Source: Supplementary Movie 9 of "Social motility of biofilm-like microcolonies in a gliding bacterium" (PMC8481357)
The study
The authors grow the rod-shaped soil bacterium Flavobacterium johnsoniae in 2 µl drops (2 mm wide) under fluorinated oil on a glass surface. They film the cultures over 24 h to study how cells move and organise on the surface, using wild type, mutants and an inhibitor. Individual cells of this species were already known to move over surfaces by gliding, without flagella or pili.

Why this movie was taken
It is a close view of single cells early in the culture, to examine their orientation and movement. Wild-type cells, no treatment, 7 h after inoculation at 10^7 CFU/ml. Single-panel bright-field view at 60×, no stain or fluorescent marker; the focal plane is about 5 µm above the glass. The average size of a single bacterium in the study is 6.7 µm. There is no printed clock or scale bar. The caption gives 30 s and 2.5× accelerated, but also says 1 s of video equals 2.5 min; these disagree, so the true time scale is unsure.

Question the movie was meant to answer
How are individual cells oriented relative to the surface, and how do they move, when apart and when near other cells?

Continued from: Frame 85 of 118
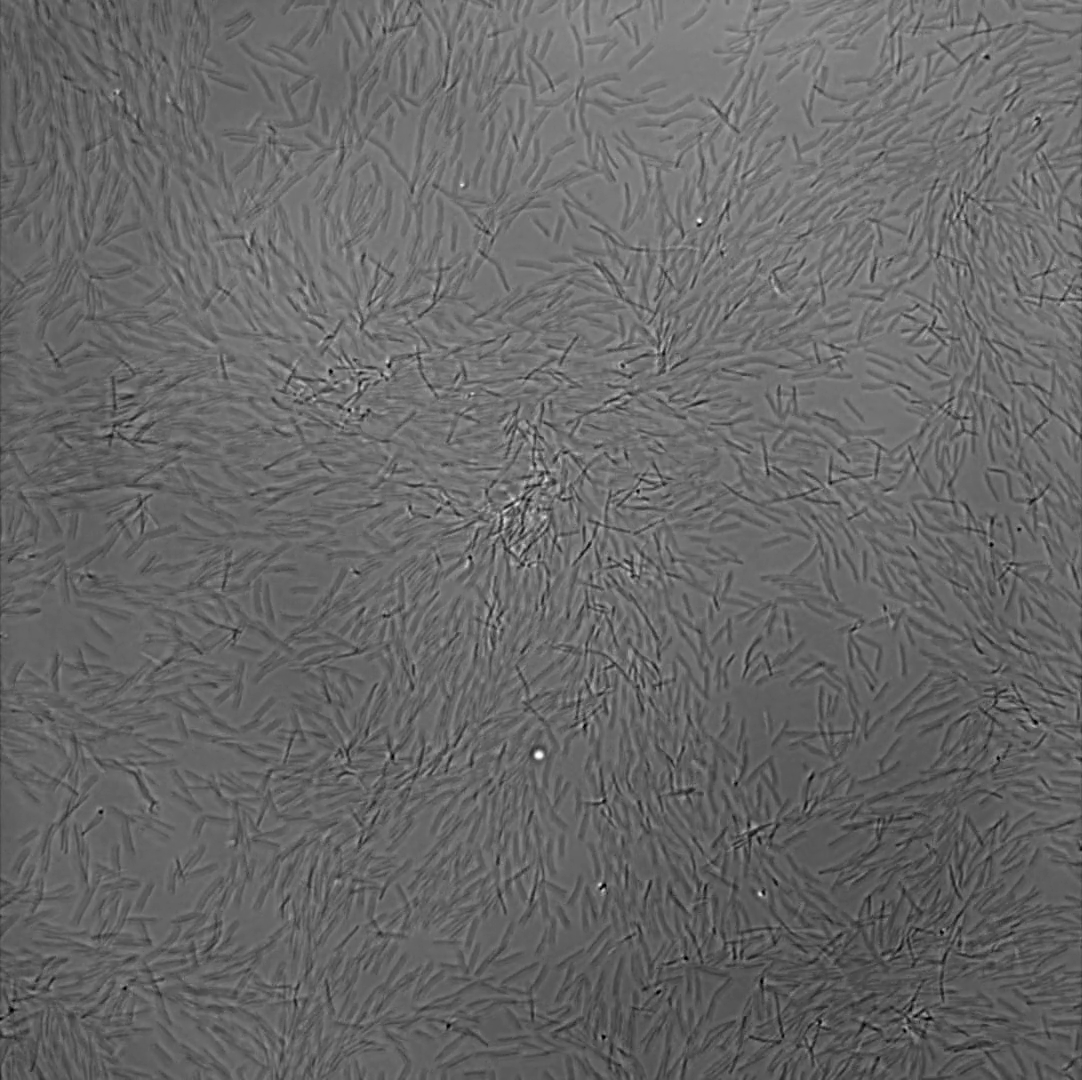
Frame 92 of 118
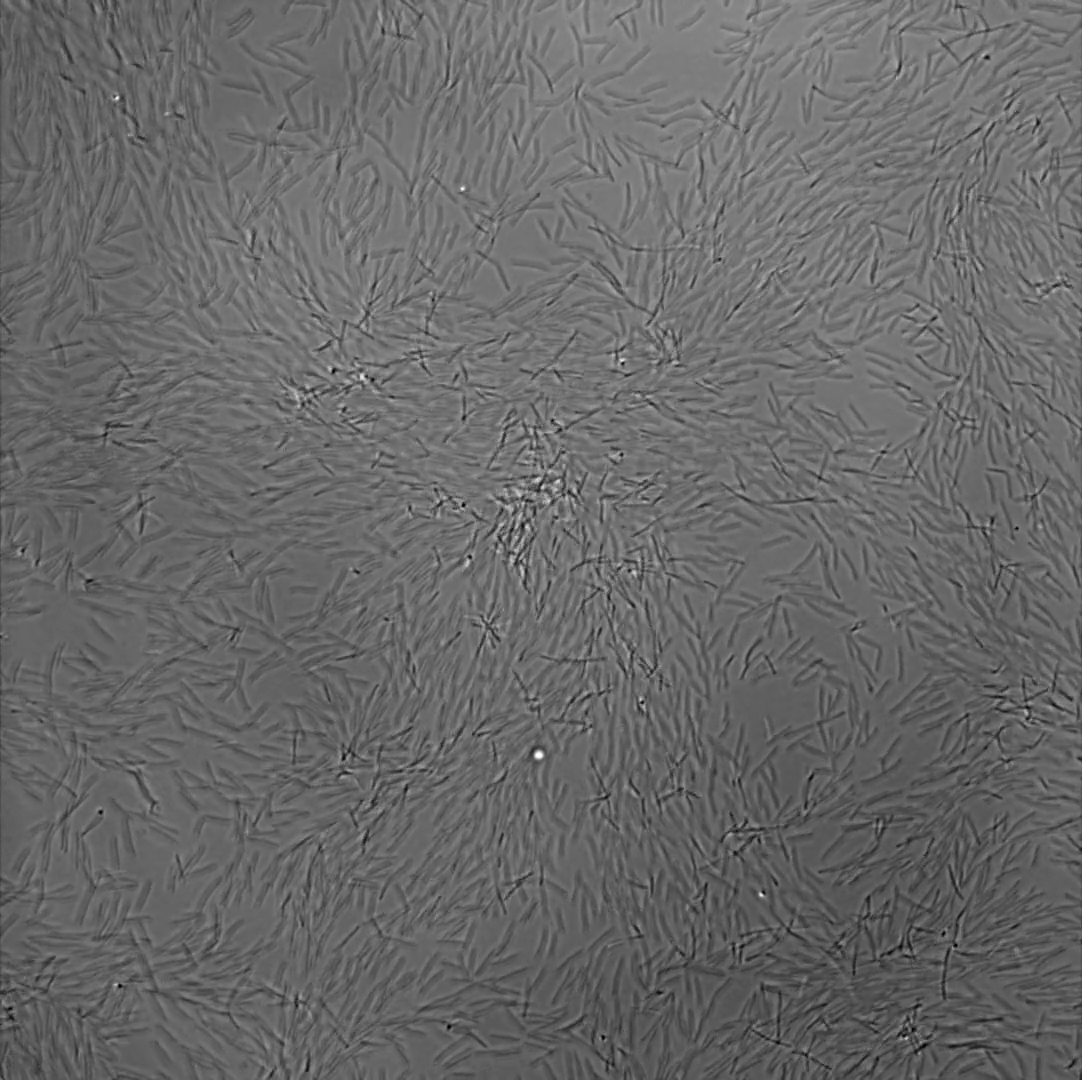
A cluster that had looked loosely bundled now shows the fanned form clearly. Directly below the central tangle, a few near-parallel raised rods give way to a small star that appears midway and keeps its centre to the end. Its cells probably hold near one end while their free ends spread; raised cells have occupied this site since the first frame, so the star is a new arrangement at an old site. Just to its right, a single short raised rod turns into a compact spot for one frame and then leans out again, as a cell pivoting on one pole through upright would.

In the central tangle, the lower core loosens into dark rods running downward while bright spots gather at its upper right, as expected if one part leans back as another steepens. The upper-left tangle draws from an extended mesh into two compact spotted knots, so steepening can split a group.

The isolated spot well above and right of the tangle fades almost at once, leaving only a faint short trace. After holding one place for more than twenty frames, that cell probably tipped down or left. Most flat streams keep their headings.

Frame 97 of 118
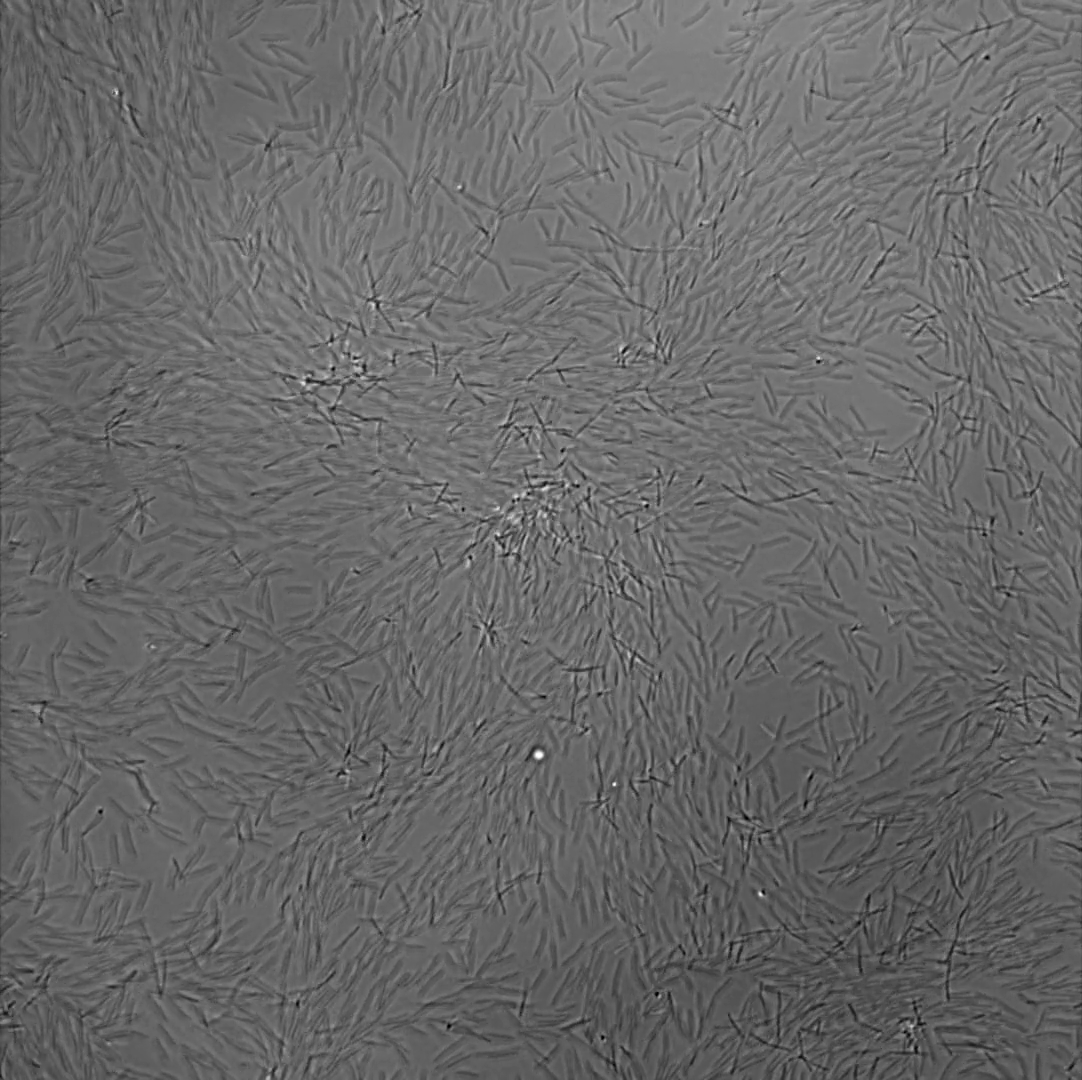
A single cell now pinwheels. Just right of the star, a short raised rod sweeps clockwise, as seen here, through about 90 degrees in four or five frames while staying at its site, as expected if its body swings around an attached pole. In other work, sheared cells tethered to glass through SprB rotate, mostly counterclockwise (PMC12239597), so the gliding motor could drive such a swing; nothing here reports the motor, and one partial turn does not show steady rotation.

The star below the central tangle shifts its rods only a little, and its centre stays put throughout. A lasting shared hold or several poles attached close together would both look like this. A second star forms just above the upper-left tangle, while that tangle's two knots open into longer crossed rods, probably as steep cells lean down and some hold on near one end.

The central tangle again turns over within its site. The rods running down from its core become shorter and sparser, leaving a slanted band of spots and short rods, so its lower members probably steepened or slid away. Just to its right, the spotted group becomes a string of dark crossed rods, as expected if its cells tip toward the glass. Most flat streams keep their headings.

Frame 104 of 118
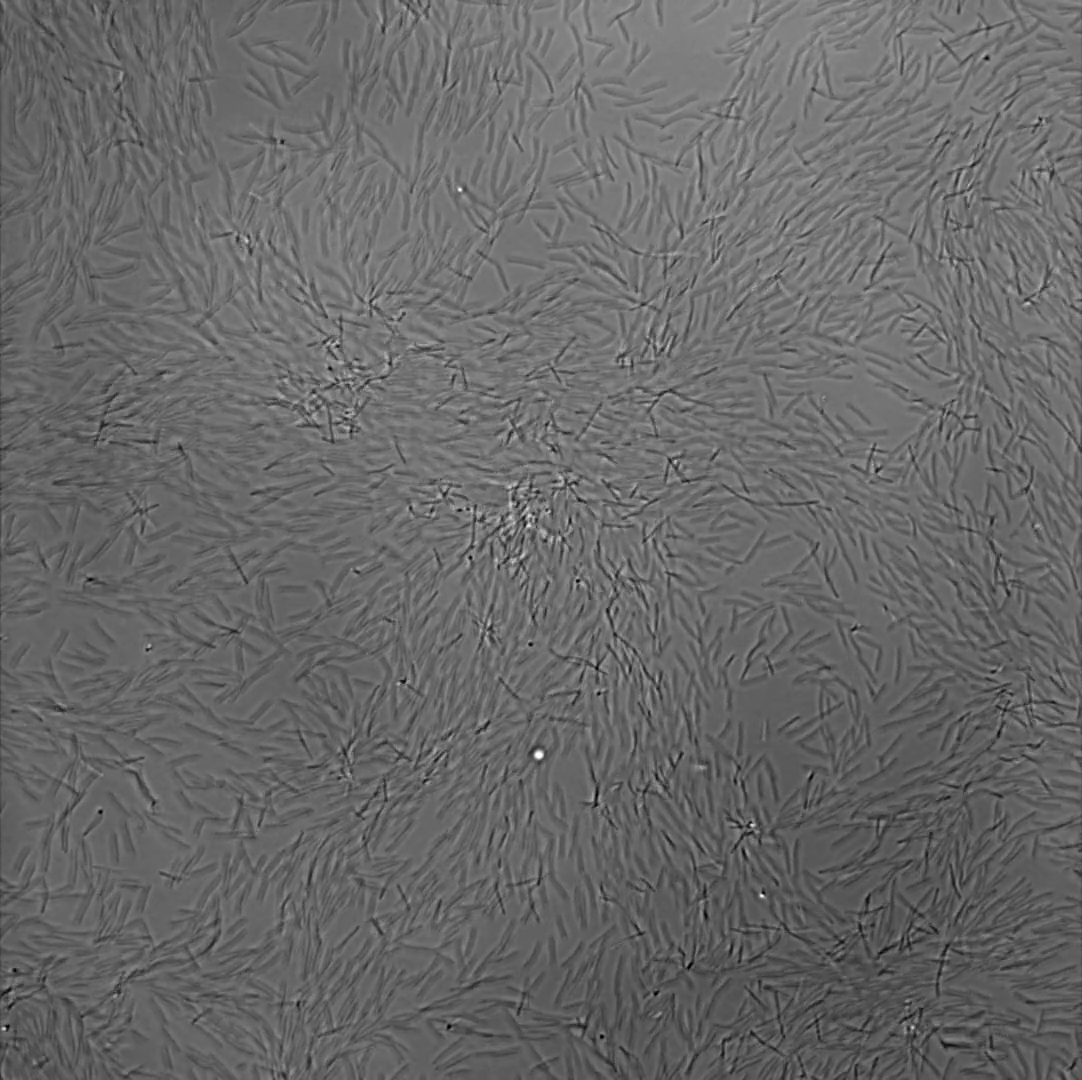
The lone cell right of the star below the central tangle now rocks through upright. It alternates several times between a compact spot and a short rod at the same place, leaning one way and then another. A pole-attached cell whose free end swings would do this; a focus change alone would not keep altering its heading. The star itself persists with its centre fixed, strengthening the case for a lasting hold there, though its rods look fainter by the end. The star above the upper-left tangle instead loosens into crossed rods, so durability clearly differs between sites. Well to the debris's lower right, crossed rods draw in to a bright-cored star, probably as members steepen around closely spaced poles.

The central tangle's slanted band gathers into a more compact spotted core, while the upper-left tangle trades most of its spots for a mesh of crossed rods lower down, so its cells probably leaned back. Farther up and left, a small group gains spots. These opposite changes again argue for local control by contact and attachment. Most flat streams keep their headings.

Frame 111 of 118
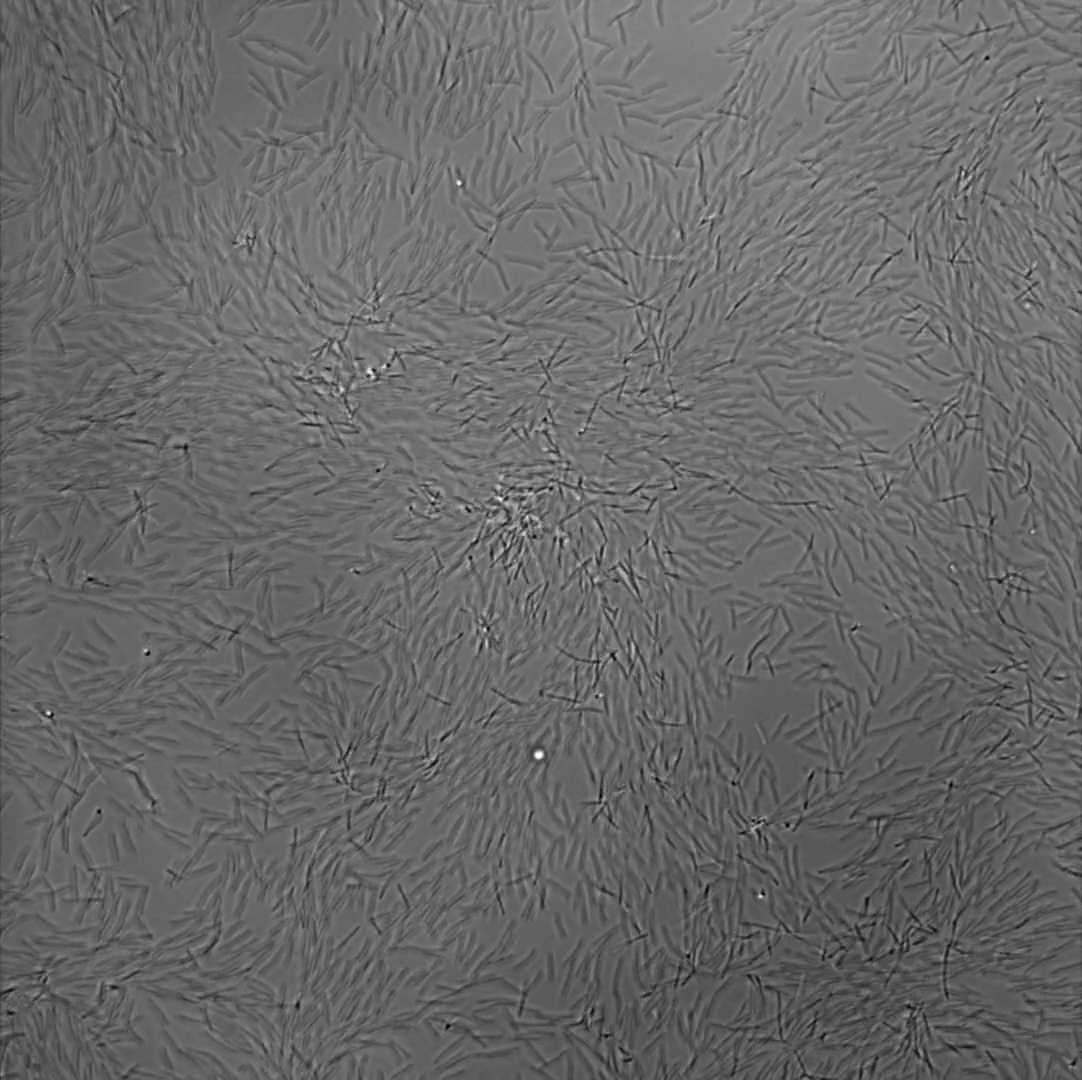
The persistent star below the central tangle now suggests that a lasting hold and changing tilt can coexist. Its centre stays put while its rods shorten and bright spots gather there by the end, as expected if cells steepen around closely spaced attached poles; a change of height through focus could add to this. The rocking cell just to its right goes the other way: its spot lasts only briefly, becomes a short rod, then a fainter, thinner one pointing along its flat neighbours. It has probably tipped down into the layer, which completes a rise and fall by one isolated cell.

The central core first opens into crossed rods, then tightens again into a bright mosaic while longer dark rods fan from its lower edge, so inner members probably stand steeper than outer ones. The upper-left tangle trades much of its lower mesh for a few distinct bright spots on its right, probably cells tipping upright. The star to the debris's lower right shrinks to a smaller bright knot. Most flat streams keep their headings.

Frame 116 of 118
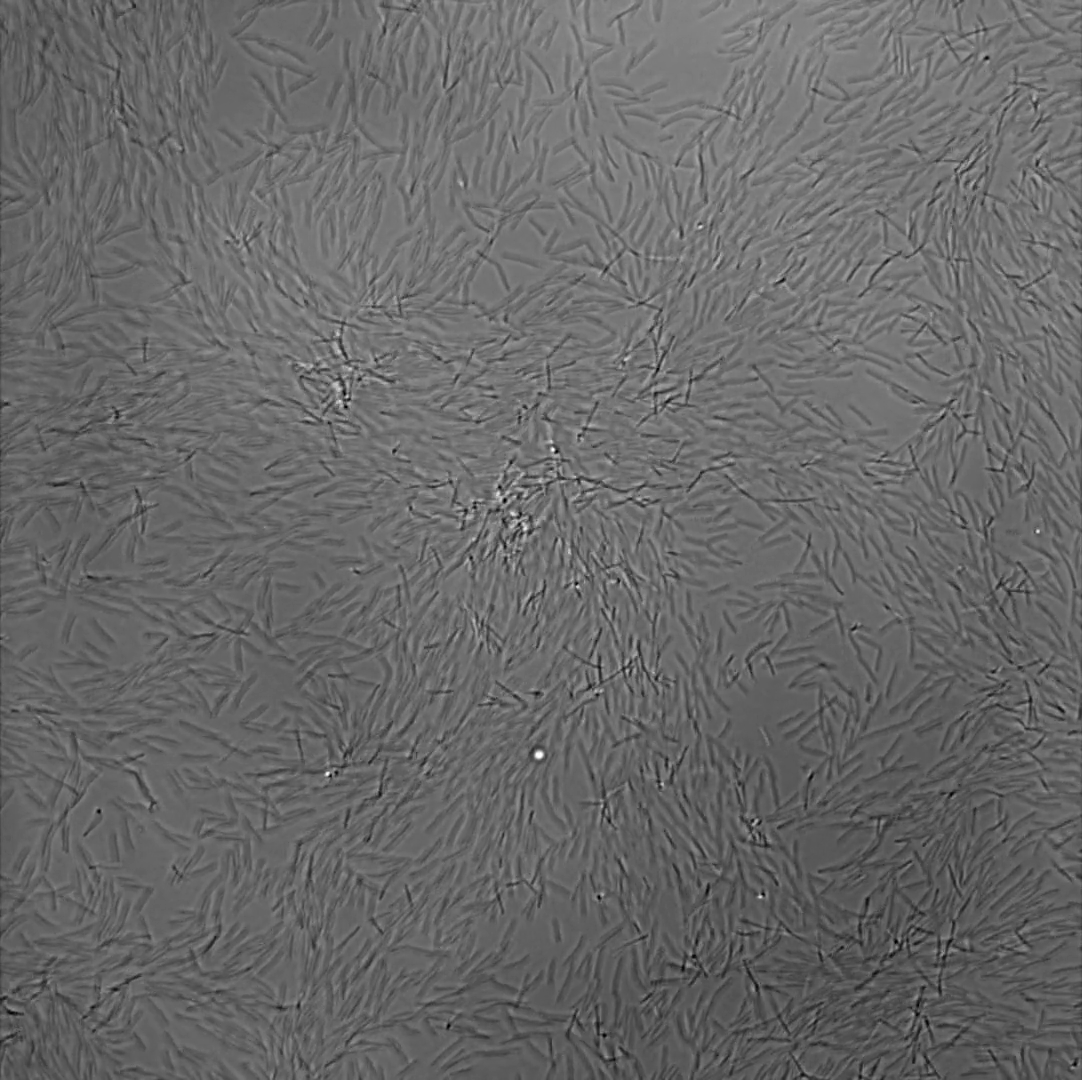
The persistent star below the central tangle finally loses its form, so the hold I thought might last is also temporary. Its bright spots fade early and its members become a few longer, nearly parallel rods at the same place, as expected if steep cells lean over and contact lines them up, although some may have released and been replaced.

The central core keeps its site but draws in. The dark rods fanning from its lower edge thin out, probably by lying back or sliding away, while its spots stay crowded. Just above it, a bright spot appears midway and remains, and another settles left of the debris; both are probably newly steep cells. The upper-left tangle loses its right-hand spots, gains some lower down, and ends as radiating rods.

Most flat streams keep their headings. Across the movie, wild-type cells mostly lie flat, while a minority tips reversibly, alone or in groups. Some isolated cells stayed up for tens of frames, so crowding is not needed to prolong the lifted state, although it may still help hold the tangles at their sites.

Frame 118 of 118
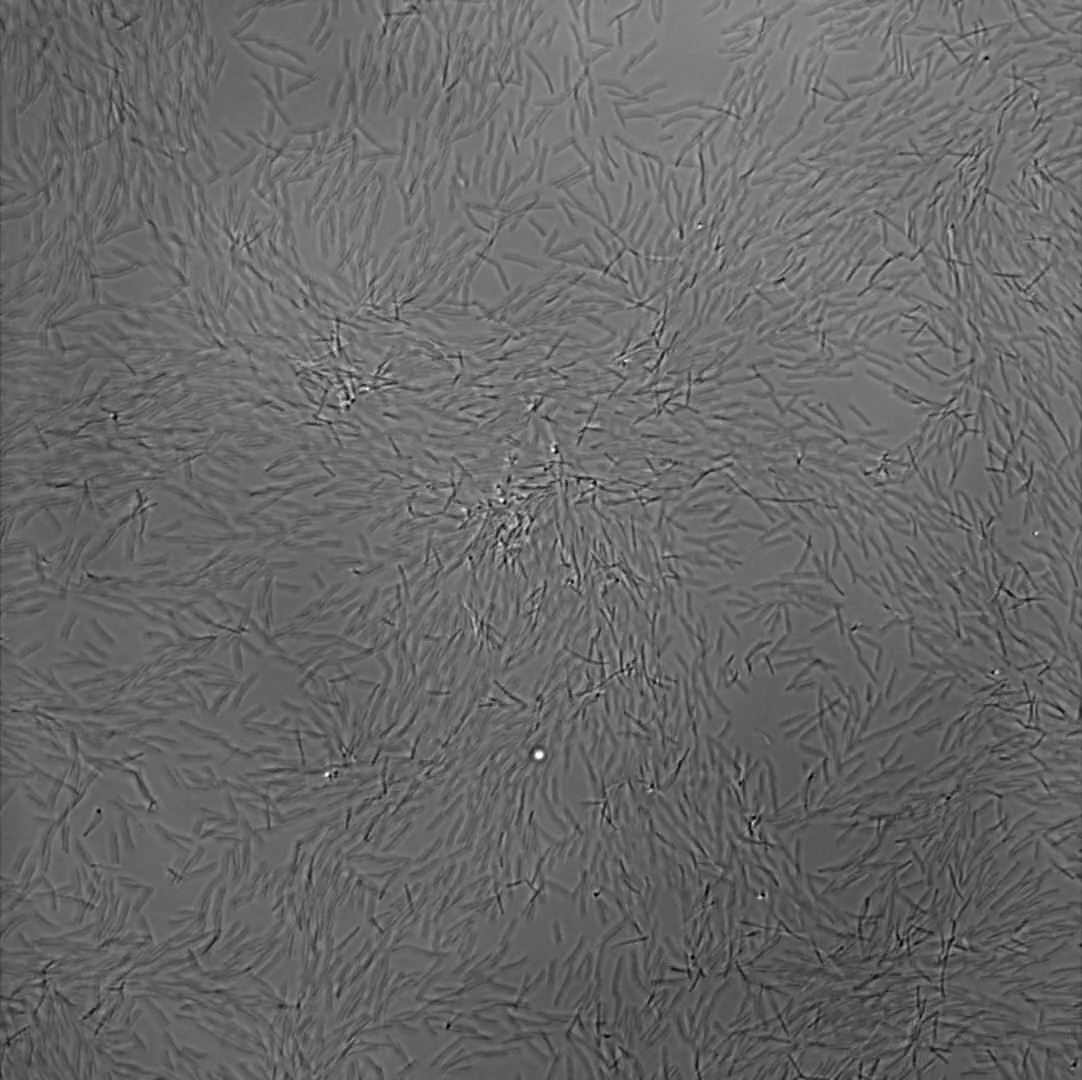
The layer keeps its order to the end, with lifted cells changing tilt at their own sites above a slow flat layer. Flat rods beside the open patches keep almost the same positions across these consecutive frames, so most are probably held by the glass or neighbours, which makes rapid back-and-forth gliding less likely for them over this short interval. They are not fixed for good: compared with many frames earlier, the same streams run along the same headings but individual rods have shifted or been replaced.

In the central core, the crowded bright spots loosen into a finer, weaker mosaic of spots and short rods, as expected if some members lean back or change height. The spots just above it and left of the debris persist. A little higher, loosely arranged rods draw into a small spotted knot, and near-parallel rods far to the right become a compact bright-spotted star, both probably by steepening. Opposite changes at the same moment again favour local attachment and contact over a drop-wide cue, though this movie cannot show which molecules hold the poles.

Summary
In this surface layer of *Flavobacterium johnsoniae*, most rods lie flat while a minority repeatedly tips up, swings and lies back, probably by pivoting on one attached pole. Adhesin-driven gliding may power this, although no molecule is visible. I use frames as time, because the caption's two scales differ about sixty-fold. At frame 1 (7 h of culture), aligned streams surround open patches, and small tangles mark crowded sites. The central tangle keeps its site and rough size to frame 118 while its cells alternate between spotted cores and crossed rods. Some groups are brief: a knot beside the debris by frame 23, loosened by 30; a small star there by 35, opened by 41. Others last: the star above the debris keeps its centre for tens of frames, and the site below the central tangle holds raised cells throughout, as a clear star from about 90 to 111. Isolated cells stand too, one of them from about frame 13 into the 90s with brief leans. The streams keep their headings to within about 7 degrees (median), although individual flat rods slowly shift or are replaced within them.

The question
Partly answered. Apart, most cells lie flat and barely glide, typically moving less than a tenth of a body length in ten frames. A few stand nearly perpendicular on one spot. The clearest, beside the star, sweeps its heading through about 90 degrees by frame 97, rocks through end-on several times to 104, and tips down by 107. Near others, most cells align flat in streams, but some rise together in tangles or stars and change tilt within the same site (frames 1, 35, 66, 92, 118). Standing therefore seems not to need neighbours, and isolated cells can stay up for tens of frames; whether crowding prolongs it is untested. I found no sustained rotation in one direction. A single focal plane cannot prove tilt or pole attachment, and the uncertain time scale prevents any measurement of speed.

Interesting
1. The central tangle persists where streams of different heading meet (frames 1–118). Misaligned neighbours may lever cells upward, as orientation defects promote new layers in *Myxococcus xanthus* (PMC11754464). Moderate confidence, since local adhesion could also fix the site. Map cell orientation across many drops and test whether tangles coincide with defects more than chance allows.

2. A lone cell swings and rocks about one point (frames 85–107), and stars keep a centre while their rods change. Tethered cells rotate in other work (PMC12239597), so the gliding motor could turn a cell held by one pole into a pinwheel; stars may be several such cells with poles close together. Moderate confidence for pivoting, low for its motor. Image labelled poles and SprB in three dimensions, and compare adhesin mutants.

3. Tilting cells change quickly beside flat cells that barely move between consecutive frames, and neighbouring groups change in opposite directions. Local attachment or contact may govern activity more than a drop-wide cue such as oxygen. Moderate confidence for local control, low for its cause. Track cells in focal stacks with a known clock, and compare gliding mutants, a proton-gradient inhibitor and altered oxygen.

